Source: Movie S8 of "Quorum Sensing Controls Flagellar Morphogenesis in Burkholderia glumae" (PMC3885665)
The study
The authors compare wild-type B. glumae, a rice pathogen with polar flagella, with quorum-sensing mutants grown at 28°C or 37°C, examining flagella and the movement of individual cells.

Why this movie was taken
It is one of a set comparing strains, temperatures and places in the swimming ring. The strain is BGS2, a tofI::Ω mutant lacking the enzyme that makes the quorum-sensing signal C8-HSL. Here 1 µM C8-HSL was added to the 0.3% soft agar plate. Cells were grown for 20 h at 28°C, taken from the I region (centre of the swimming ring) and observed in LB broth. Single panel, phase contrast, 40× objective, no fluorescent marker or colour code. The paper says each clip runs 30 s in total; with 450 frames this implies about 15 frames per second, if playback is real time. No clock or scale bar is printed. Frame size is 480 by 320 pixels; pixel size is not given.

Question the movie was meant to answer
How do individual cells of this mutant, supplied with the signal, move in liquid?

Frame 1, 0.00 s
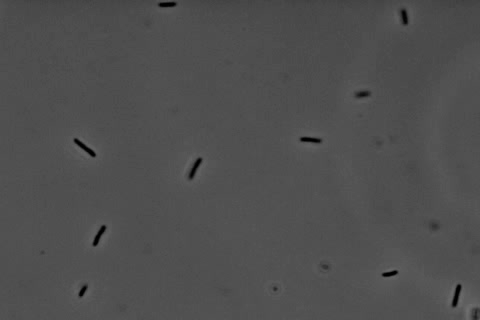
These are single cells of *Burkholderia glumae*, a rod-shaped rice pathogen that normally swims by rotating polar flagella, using membrane motors driven by an ion gradient. In earlier work on strain BGR1, the parent of this mutant, TofI makes C8-HSL, which binds the regulator TofR; TofR then turns on *qsmR*, and QsmR activates *flhDC*, the master switch for flagellar genes. In two other strains *qsmR* acts largely independently of TofI and TofR [PMC11478832], so this chain is not universal. This mutant lacks TofI but should keep the receptor, so the C8-HSL in the agar can stand in for the missing signal. Unsupplied BGS2 still forms flagellum-dependent pellicles at 28°C [PMC6978641], so it may not lack flagella at this temperature. The movie shows how signal-supplied cells from the crowded ring centre swim.

The population is now sparse, with about ten well-separated rods, so each cell can be followed without crowding or collisions. Their lengths differ roughly twofold, and the longest are probably close to division; the slightly bent rod in the close-up may be one of these, though no septum is clear. The cells point in many directions, giving no sign of a common flow. A few are blurred, so they probably lie at other depths in the broth or are tilted. Flagella are too thin to see in phase contrast, and one frame cannot show who is swimming, so motility must be judged from the coming displacements.

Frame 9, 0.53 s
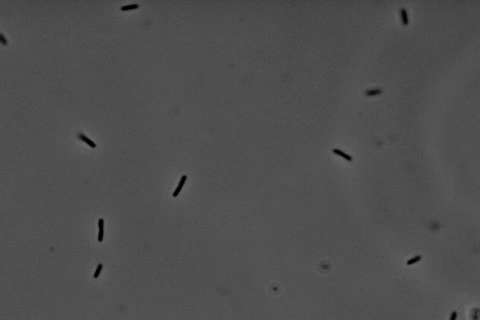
Many of these cells are swimming, so signal-supplied BGS2 evidently has working flagellar motors. The fastest rods advance roughly along their long axes by about two body lengths in this half second, in different directions, which neither a shared current nor Brownian jostling easily explains. Such end-on travel fits thrust from polar flagella, although these remain unseen.

Motility is uneven. The short lower-left cell runs toward its longer neighbour, then nearly stalls at about 0.27 s and keeps reorienting; its motor may have slowed or switched direction. The central rod does the opposite, barely advancing before gliding off lengthwise. Its curvature keeps changing as it goes, probably because a bent body rolls against the turning flagella. The bent rod pivots but advances little, and the upper-right cell stays put, either stuck to glass or inactive.

The left rod shortens as one end blurs, so it is tilting in depth; some of the length differences I noted earlier may therefore be tilt rather than growth stage.

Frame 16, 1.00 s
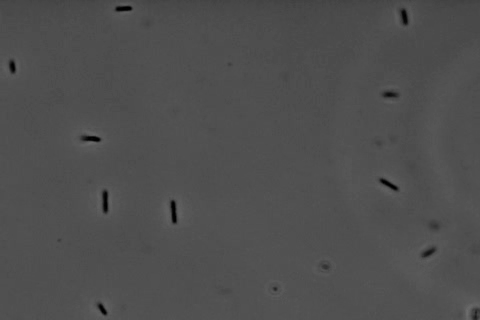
More of the flagellar motors are now driving sustained runs. The short lower-left cell restarts at about 0.67 s but heads away from its longer neighbour, broadly back from its first run. Its body swings only about 50° in small steps between the two runs, with no half-turn, which favours motor reversal, the usual way polar flagellates back up. The longer, slightly bent neighbour turns from pivoting to swimming the other way, so a current cannot carry both.

The fastest rod, on the right, glides steadily along its axis for about 2.5 body lengths, roughly five per second, with a small wobble probably from counter-rotation of the body against its flagella. The central rod instead swings its axis as it speeds up, tracing a curve, perhaps through drag near the glass.

The left rod rotates almost in place with one end out of focus, possibly tethered there. The upper-right cell still does not move, so not every cell in the sample is swimming at once.

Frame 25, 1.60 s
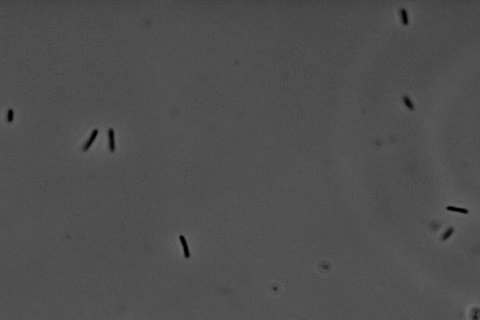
Most of these cells keep their runs going, so the motors driving polar flagella are sustaining thrust. The longer neighbour of the short lower-left cell moves about 2.5 body lengths along its axis, while the short cell swims out of view. The fastest right-hand rod still covers over five body lengths per second, now on a gentle curve. A very short cell at the left edge matches that relative pace, wobbling as it goes. The central rod manages only about half of it, perhaps because fewer motors are active or drag near the glass is greater.

The left rod turns steadily one way, about 65° in 0.6 s, while its centre stays put. Both ends swing, so my suggestion of tethering at one end now looks wrong; it may be held near its middle, or its thrust may be turning it without net travel. The turning begins before the longer cell swims alongside, so the neighbour's wake did not start it.

The upper-right cell remains fixed without visible jostling, favouring adhesion; its motor state is therefore unknown.

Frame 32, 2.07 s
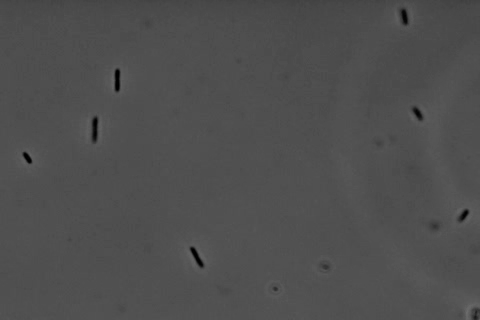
The left rod's motor now propels it, rather than just turning the cell. Its steady rotation ends near 1.87 s as both ends come into similar focus, so the body has levelled. It then moves lengthwise by about half a body length, rocking slightly as it goes. This argues against my idea that it is held at its middle. The longer cell ahead, moving the same way at about five body lengths per second, could drag it a little, but self-propulsion is likelier.

The central rod pauses until about 1.74 s, swings its axis by roughly 25°, then glides off at only about two body lengths per second. A brief motor slowdown or switch could do this. The small right-hand cell is similarly slow but swings widely, so some thrust probably goes into wobble.

The very short cell keeps curving at about seven body lengths per second, though in absolute terms it is slower than the longer cell. The long right-hand rod swims out of view, while the upper-right cell stays fixed.

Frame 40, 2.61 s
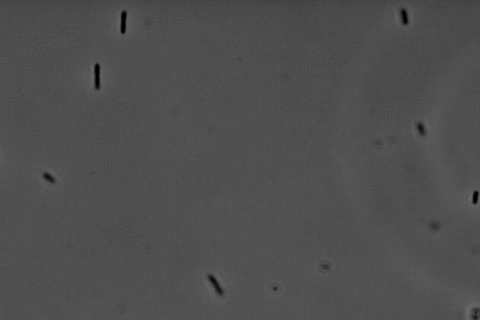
The left rod has gone from a hesitant start to a full run. Its speed along its axis rises from about three to a little over four body lengths per second, nearly matching the longer cell ahead. The leader does not pull away much and the follower does not close in, so both are probably driven by their own polar flagella at similar thrust. This weakens my earlier idea that the leader's wake contributed. Both bodies rock slightly as they advance, as expected if the body rolls against rotating flagella.

The very short cell slows to less than half its starting pace as its path flattens and its whole outline blurs. It is moving out of focus, so some speed may now be directed in depth, although a real drop in thrust is possible. The central rod keeps gliding at roughly two and a half body lengths per second and also softens in focus. The small right-hand cell advances only about one body length while swinging its axis. The right-edge cell rocks through some 30° but holds its course at about three body lengths per second. The upper-right cell remains fixed.

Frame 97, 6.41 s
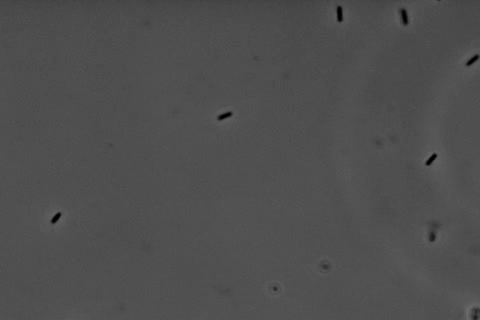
Two cells reverse clearly, and their motors give quite different speeds in the two directions. The cell at the right edge stops near 2.8 s, partly hidden by the field edge, then retraces its line with its body unturned, going from about three to six body lengths per second. A rod that enters from above runs at nearly five, stops near 5.8 s and backs off at about two. A polar motor switching rotation best explains both. In *Pseudomonas putida*, which has a polar tuft, cells may change speed on reversing, and wrapped flagella halve it [PMC5711944]; something similar may happen here, but the flagella are unseen.

The very short left cell nearly stops by 3.9 s in sharp focus, so a real loss of thrust looks likelier than travel in depth. It pivots, runs one way, halts again near 5.1–5.3 s, then backs along the same line unturned at about seven body lengths per second.

After its reversal the right-edge cell sweeps a wide, one-handed arc before straightening. Drag near glass can bend paths this way, but its blurring mid-arc means it did not stay at one depth. The small cell nearby keeps tipping and pivoting with little net travel, so it may be loosely attached or weakly propelled. The two long swimmers and central rod have left, and the upper-right cell stays fixed.

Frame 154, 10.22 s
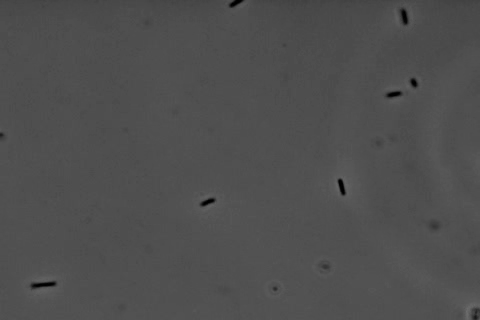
Swimming remains active and frequently redirected in these signal-supplied mutants. The mid-field rod, now backing along its axis at about two body lengths per second, stops near 7.1 s and by 7.5 s travels nearly the opposite way at seven to eight. Its body swings continuously through about 50° and settles some 30° from its old line, without a half-turn, so this is another likely motor reversal. The same cell has thus gone from fast to slow to fast across two reversals.

The small pivoting cell on the right breaks into a run near 6.7 s and traces much of a loop at roughly three to eight body lengths per second. My suggestion that it was attached therefore looks wrong: it was free, with weak or unsteady thrust. A still shorter, tiny cell passes it and covers more than ten of its own lengths in one general direction, rocking from side to side and slowing from about five to three lengths per second; so short a body probably wobbles strongly against its flagella.

A cell almost twice the usual length swims in at about two body lengths per second, probably near division, though no septum is clear. Headings still differ widely, arguing against flow, and the upper-right cell stays fixed.

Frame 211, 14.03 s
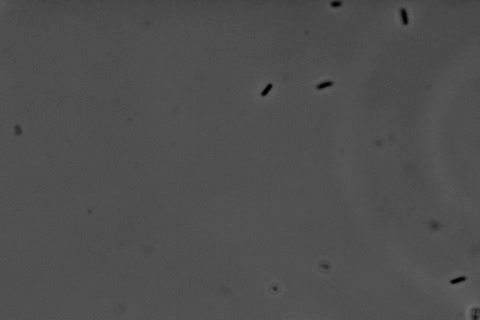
Motor-driven swimming continues, and cells change course both gradually and abruptly. The rod beside the tiny cell swims a wide one-way arc of about half a circle at about three to nearly seven body lengths per second. Around 11.7–12.1 s it crosses the fixed upper-right cell and emerges without stopping or stirring it. The long cell bends the opposite way at about two. Drag near glass could cause both curves, with opposite senses if the cells lie near opposite surfaces or swim with motors turning in opposite directions.

A rod entering at the top slows by 11.5 s, then retraces its path at similar speed with its body line turned only about 30°, again favouring motor reversal. The fast mid-field rod drops to less than half its speed near 11.9 s and drifts across its own axis. Its body swings by tens of degrees from frame to frame and once tips end-on, so its flagella probably still exert torque without steady thrust.

The tiny cell keeps a rocking run at about three body lengths per second and slows almost to a stall by 14 s. A blurred body and a speck creep the same way at under a tenth of typical swimming speed, so a weak drift may exist, which I had missed, but it cannot explain these runs.

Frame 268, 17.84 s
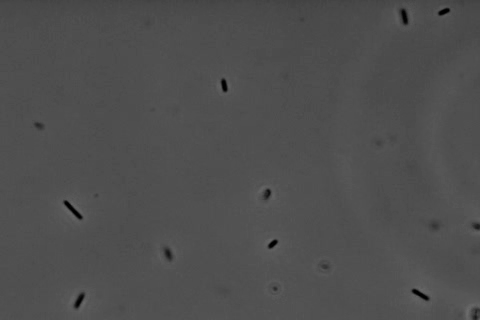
Runs, stalls and a further reversal alternate in these signal-supplied mutants. The mid-field rod swims about four to six body lengths per second along a bending path, then from 15.9 s makes almost no headway for two seconds. Its axis still swings by roughly 40° between observations, and one end blurs as it tips. Its motor has probably slowed or is switching too often for net thrust, leaving Brownian rotation to help re-aim it; brief contact with glass is also possible. In *Pseudomonas*, another polar flagellate, pauses do separate runs.

A rod moving in from the right edge at about two and a half body lengths per second stops near 14.8 s, backs along its line with its body unturned and speeds to nearly seven, so its motor has probably reversed. By 15.6 s it too is pivoting with little net travel, as is a cell beside the fixed upper-right cell.

Other motors keep thrusting. A very long cell holds about two and a half body lengths per second along its axis, while a shorter left-hand rod starts near five and turns by about 45–60° as it leaves focus.

The blurred body and the speck now creep on differing headings, which weakens my suggestion of a shared drift.

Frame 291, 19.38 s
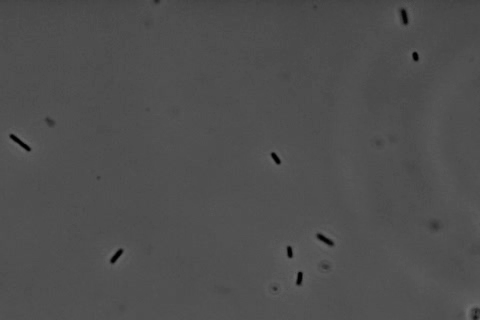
Two swimmers meet at close range and separate without sticking, so the motor of the moving cell keeps its thrust through the encounter. The tipping mid-field rod resumes swimming at about four body lengths per second, comes alongside a nearly stationary smaller rod at 18.84 s, then appears to pass it without slowing; its heading bends only gently afterwards. The smaller rod swings about 135° one way as the other approaches and passes. The swimmer's flow or brief contact probably supplied some torque, but this cell could have been pivoting by itself.

Elsewhere, a rod coming from above runs at about seven body lengths per second, almost halts near 18.3 s, swings its axis by roughly 25° and continues broadly forward. This fits a pause better than a lasting reversal. The lower-left rod likewise drops from about seven to one while swinging.

The cell beside the fixed one swims away, then stalls and tips nearly end-on. The very long cell keeps its rocking run.

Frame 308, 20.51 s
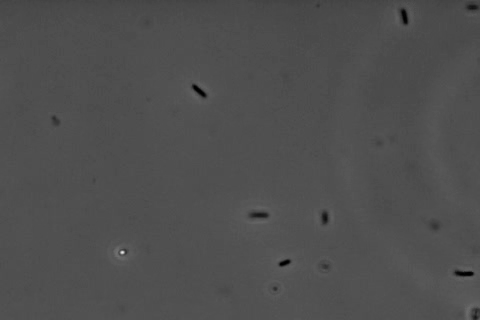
Individual cells keep switching between stalls and runs. The cell below the fixed one, which had stalled nearly end-on, levels out by 19.58 s and swims off at roughly six to eight body lengths per second, first back along its line of arrival and then on a curve. It arrived at only about five. Its stop was therefore a pause, not lost motility, and a pause ending in motor reversal is likely, although the end-on phase hides which pole leads. Its fixed neighbour stays put.

The lower-left rod still makes no headway. Its axis swings through about 55°, then it tips end-on and shows as a bright spot, probably because its length now lies along the light path. Weak thrust with Brownian rotation could do this, as could loose attachment by one pole.

The small rod, probably the one passed earlier, turns about 90° one way while creeping less than a body length. It continues after other swimmers have moved off, so I now think their flow mattered less than I suggested.

Two swimmers blur as they change depth: the longer slows from about five to under two body lengths per second, while the shorter keeps running and turns. The very long cell swims out of view.

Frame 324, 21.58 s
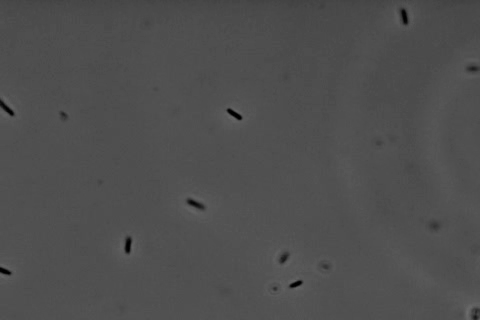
Stalling here looks like an active motor state rather than simple loss of drive. The lower-left rod levels out from end-on, then swings its axis by at least 50° in 0.2 s, twice in succession, while its centre moves less than half a body length. That is fast for Brownian rotation alone, so unsteady flagellar torque probably contributes. Neither end stays at a common point, which makes my suggestion of attachment by one pole unlikely.

The mid-field rod runs at about four and a half body lengths per second until 21.05 s, then abruptly stops, tips in depth and levels again nearly on its old axis, as in a run-to-pause switch. The longer blurred swimmer recovers from about two to three and a half as its path bends. The short swimmer holds about six through a turn of roughly 80°, so its thrust survives steering.

Several specks and the blurred body creep the same general way, reviving a possible weak drift, far too slow to explain these runs.

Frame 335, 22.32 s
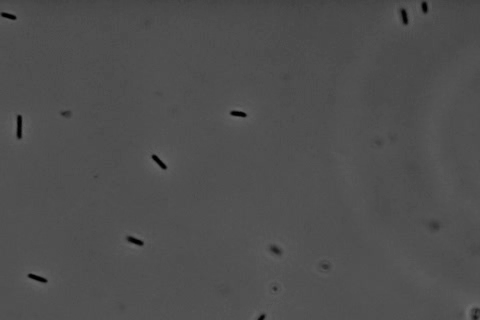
Three stalled cells are being twisted strongly by something that gives them little net propulsion, which strengthens the case that their motors are still running. The long rod at the left edge swings about 50° in 0.07 s, far more than Brownian rotation should turn a body that long, then levels and starts sliding along its axis. The mid-field rod rocks back and forth by up to 45–50° and the lower-left rod by 60° or more, each moving less than half a body length. Unsteady or frequently switching flagellar thrust could do this, although tilt in depth exaggerates some swings.

Coordinated thrust looks quite different. The small right-hand swimmer holds roughly nine body lengths per second through a smooth turn of about 80°, passing the fixed cell, which does not stir. The longer swimmer sharpens into focus and keeps nearly four, so its earlier slowing was temporary. The short swimmer is half out of view at the lower edge, while a new rod at lower left glides at about two.

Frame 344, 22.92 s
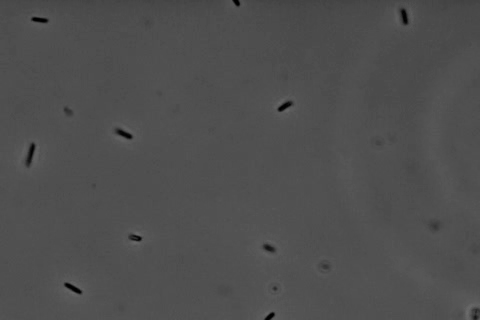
Swinging and swimming now occur in the same cell. The long left-edge rod advances at a fairly steady two body lengths per second while its axis rocks back and forth by about 25–30° between observations. A body precessing against its rotating flagella would do this, so I drew too sharp a line between strong twisting and useful thrust.

The short swimmer at the lower edge does not leave. Only its tip shows for a moment near 22.5 s, and then it slides back into view along nearly the same body line, more slowly than it arrived. A motor reversal is the likeliest cause, though the turnaround is partly hidden by the edge.

The mid-field rod ends its stall and runs at about five body lengths per second, flexing slightly. From 22.72 s its axis swings, it tips nearly end-on by 22.85 s and levels on a new line at 22.92 s, still drifting forward. This looks like an abrupt reorientation, perhaps from a motor switch or slowdown, though wobble could contribute.

The lower-left stalled rod keeps pivoting and then tips, with little net travel. The longer swimmer holds about four body lengths per second on a gentle curve, and two other left-hand rods hold about three. The small fast swimmer has left, and the fixed cell remains still.

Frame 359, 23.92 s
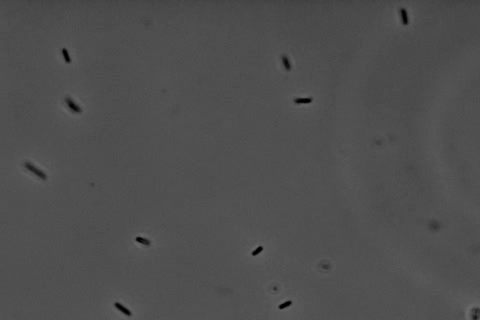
Motors here stop, restart and probably reverse. The long left-edge rod creeps forward, swings its axis about 45° in 0.13 s, then slides along its new line at about two body lengths per second. By 23.79 s it is backing along that line with its body unturned, at roughly half the speed. Polar motor reversal best explains this, although the cell also leaves focus.

The mid-field rod makes almost no headway until 23.59 s, swinging and tipping nearly end-on, then accelerates to about four body lengths per second. Its abrupt reorientation noted earlier was therefore the start of another stall. The lower-left stalled rod swings one way and back, still with little net travel.

The upper-left rod holds about three to four body lengths per second through a 70–80° turn, so it steers without stopping. The longer swimmer slows to about half its pace as it overlaps the blurred body; contact is possible, but its foreshortening suggests tilt in depth too. The fixed cell remains still.

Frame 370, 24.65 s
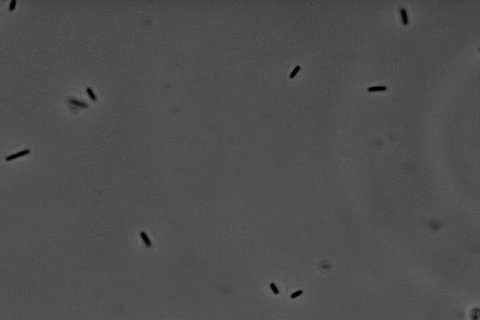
One swimmer makes a clear motor reversal, while other cells switch between stalls and runs. The longer swimmer crosses over the blurred body to its far side at only about one to two body lengths per second, nearly halts around 24.32–24.39 s, then comes back over it with its body unturned, reaching roughly five to six. The blurred body stays put, so they are probably at different depths, which weakens my suggestion of contact.

The long left-edge rod comes into focus still backing at about two body lengths per second, then stops and swings some 45° in 0.13 s. The rod beside the mid-field runner brakes from a short run and swings over 100° almost in place. The lower-left rod still pivots without travelling. By contrast, a small lower rod pivots about 75°, then swims off at about five and a half, so reorientation can lead into a run.

The mid-field runner holds about five with slight rocking, and the upper-left rod about four. The fixed cell remains still.

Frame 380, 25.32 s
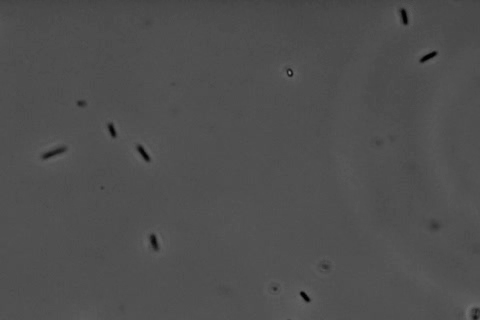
Flagellar motors keep switching cells between runs and stalls, and one close pass neither stops nor pairs two swimmers. The longer swimmer leaves the blurred body and crosses the shorter upper-left rod around 24.8 s. They overlap, then separate by 24.99 s. The longer one holds six to seven body lengths per second as its heading bends by roughly 25°, and the shorter drops from about six to three. Hydrodynamic drag or light contact could explain that slowing, but it may be the rod's own motor, and the two may lie at different depths.

The long left-edge rod ends its pause and slides at about two body lengths per second, still rocking. It now travels away from the edge it had been backing toward, without a half-turn of its body, so its motor has probably reversed again. The mid-field runner holds nearly five while rocking by 20–30°. The rod beside it stays stalled and tips end-on. The lower-left rod goes from level to end-on in 0.14 s and levels again, barely travelling. One small lower rod swims out of view, while its neighbour turns about 70° one way with little headway. The fixed cell remains still.

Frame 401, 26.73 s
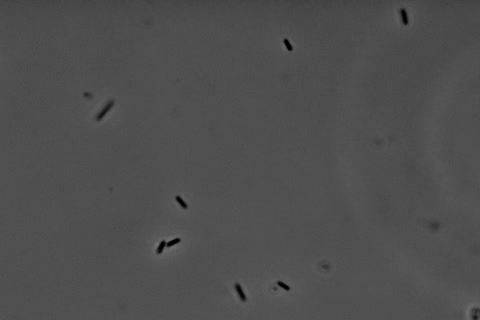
Flagellar motors carry one swimmer straight into a cell that was pivoting in place. A rod enters from below at about six body lengths per second and partly overlaps the lower-left rod at 26.46 s. By 26.73 s two sharp cells lie almost end to end. I cannot tell which is which: the newcomer may have slid past, or slowed on contact. The lower-left rod had already swung back and forth with almost no travel before the newcomer arrived, so that pivoting came from itself.

The shorter upper-left rod climbs from about four to six body lengths per second, so its slowing after the crossing was temporary; the longer swimmer holds about six. The small lower-right rod turns one way through nearly 180° in 1.1 s, then moves off at about two. The tipping upper rod covers about two body lengths in one direction, so "stalled" overstated its case. The mid-field runner passes the fixed cell without stirring it and leaves.

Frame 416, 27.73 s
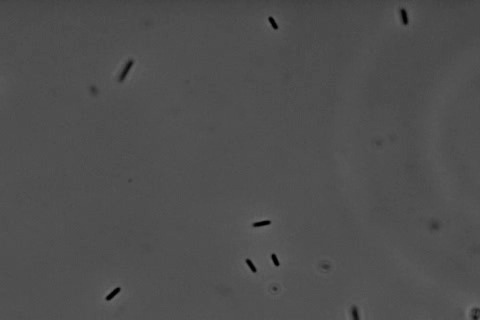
The two cells that met end to end part within about 0.13 s, so the contact, if any, did not bind them. Both then swim away at roughly five to six body lengths per second. The one leaving downward retraces the newcomer's line of approach at the same speed and body angle, and blurs again as the newcomer had, so it is probably the newcomer backing out by motor reversal. The other is then the lower-left pivoting rod, gone from stall to run, although an exchange during the overlap cannot be excluded; either way the pivoting cell's motor could still deliver useful thrust. The cell leaving downward nearly stops by 27.53 s, its axis rocking as it slows, as in another pause.

The other departing cell crosses a third swimmer, probably the shorter upper-left rod. They overlap around 27.06–27.26 s, then separate with the longer cell still nearly level and the shorter still oblique, so they passed rather than rebounded. Both keep about five to six body lengths per second; they may have been at slightly different depths.

The long left rod and the small lower-right rod hold only about two, and the upper rod progresses similarly while its axis rocks some 40°. The fixed cell stays still.

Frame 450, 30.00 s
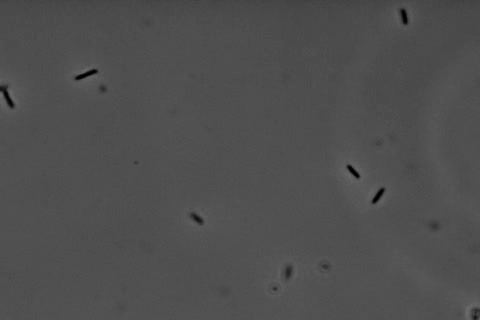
Reversal is now the commonest manoeuvre, with several cells retracing their paths with little turn of the body line. The long left rod advances at about two body lengths per second until 28.46 s, backs off at three or more, then halts from 29.27 s. A rod entering at the top at nearly five stops near 28.7 s and backs out of view at over six. The small lower rod glides at about two, then from about 29.4 s returns at six or more, blurring as it leaves focus. Its neighbour stalls and tips around 28.5–28.9 s, then runs back at up to seven. Switched polar motors best explain this; only the neighbour's leading pole is hidden, while it is end-on. Several cells are again about two or three times faster one way than the other, which a change in how the flagella drive the cell could cause.

The right-hand rod slows from about five to below one while turning, then creeps on at about two, having turned over 100° one way by the end: a pause that re-aims it. Two left-edge cells overlap at the end, outcome unknown.

Overall, signal-supplied BGS2 swims with runs, pauses and probable reversals. Crediting C8-HSL for this requires the untreated mutant. The fixed cell never moved.

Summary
*B. glumae* swims by turning polar flagella with ion-driven motors. In earlier work on the parent strain, C8-HSL acts through TofR, *qsmR* and *flhDC* to switch on flagellar genes, though in other strains *qsmR* works largely independently [PMC11478832]. BGS2 cannot make C8-HSL, but here received it in the agar.

Sparse rods at 0.00 s were swimming lengthwise by 0.53 s, in different directions and far faster than any possible drift. Many runs reached about four to seven body lengths per second, though some cells managed only about two. Cells retraced their paths with little body turn around 2.8, 5.3, 5.8, 7.3, 11.5, 14.8, 22.5, 23.8, 24.4 and 28.5–29.4 s, probably through motor reversal. Others stalled, swung or tipped, then ran again, notably at 17.8–19.4 and 22–24 s. Close passes at 18.8, 24.8 and 26.5–27.7 s left no lasting pairs. A pair overlapping at 30.00 s is unresolved. One upper-right cell never moved, even when a swimmer crossed it near 12 s, probably because it was stuck to glass.

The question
Individual signal-supplied BGS2 cells swim actively in liquid, combining straight or curved runs, pauses with reorientation, and probable reversals. The movie answers this descriptive question clearly: runs show by 0.53–2.61 s, a pause ending in a run at 17.84–19.38 s, and back-and-forth travel at 6.41, 10.22 and 30.00 s. It does not answer the causal question. In the companion clip of untreated BGS2 from the same ring region at 28°C, many cells also swim along their axes, though the field is more crowded; at 37°C untreated BGS2 hardly moves. Swimming itself therefore cannot be credited to C8-HSL here. Wild-type cells from the ring centre look faster, so rescue may be incomplete, but one field per condition and unconfirmed clip timing do not allow a firm comparison. Flagella are invisible, so their presence and number are inferred. Speeds are approximate because there is no scale bar and real-time playback is assumed.

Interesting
1. Stalled cells swing strongly, up to about 50° in 0.07 s (22.32 s), with little travel. Their motors may still turn or switch during pauses. Moderately sure, since tilt exaggerates angles. Test: high-speed imaging of stained flagella, or tethered-cell recordings, including paralysed-motor cells.

2. About half the clear reversals change speed roughly two- to fourfold: three to six body lengths per second at 2.8 s, five to two at 5.8 s, two to seven at 7.3 s in that same cell. *Pseudomonas putida*, with a polar tuft, swims at half speed with its flagella wrapped around the body [PMC5711944]; *B. glumae* may have a similar slow mode. Sure of the speed change, unsure of the cause. Test: fluorescently labelled flagella filmed through reversals in wild type, untreated and signal-supplied BGS2, and a *cheY* or *cheA* mutant.

3. Cells from one sample differ widely: the very long cell held about two and a half body lengths per second, while a small one reached nine. This could reflect flagellar number, growth stage, swimming mode, drag near glass or uneven signal response. Sure of the variation, unsure of its cause. Test: calibrated three-dimensional tracking of cells carrying a *flhDC* reporter, followed by flagellar counts.

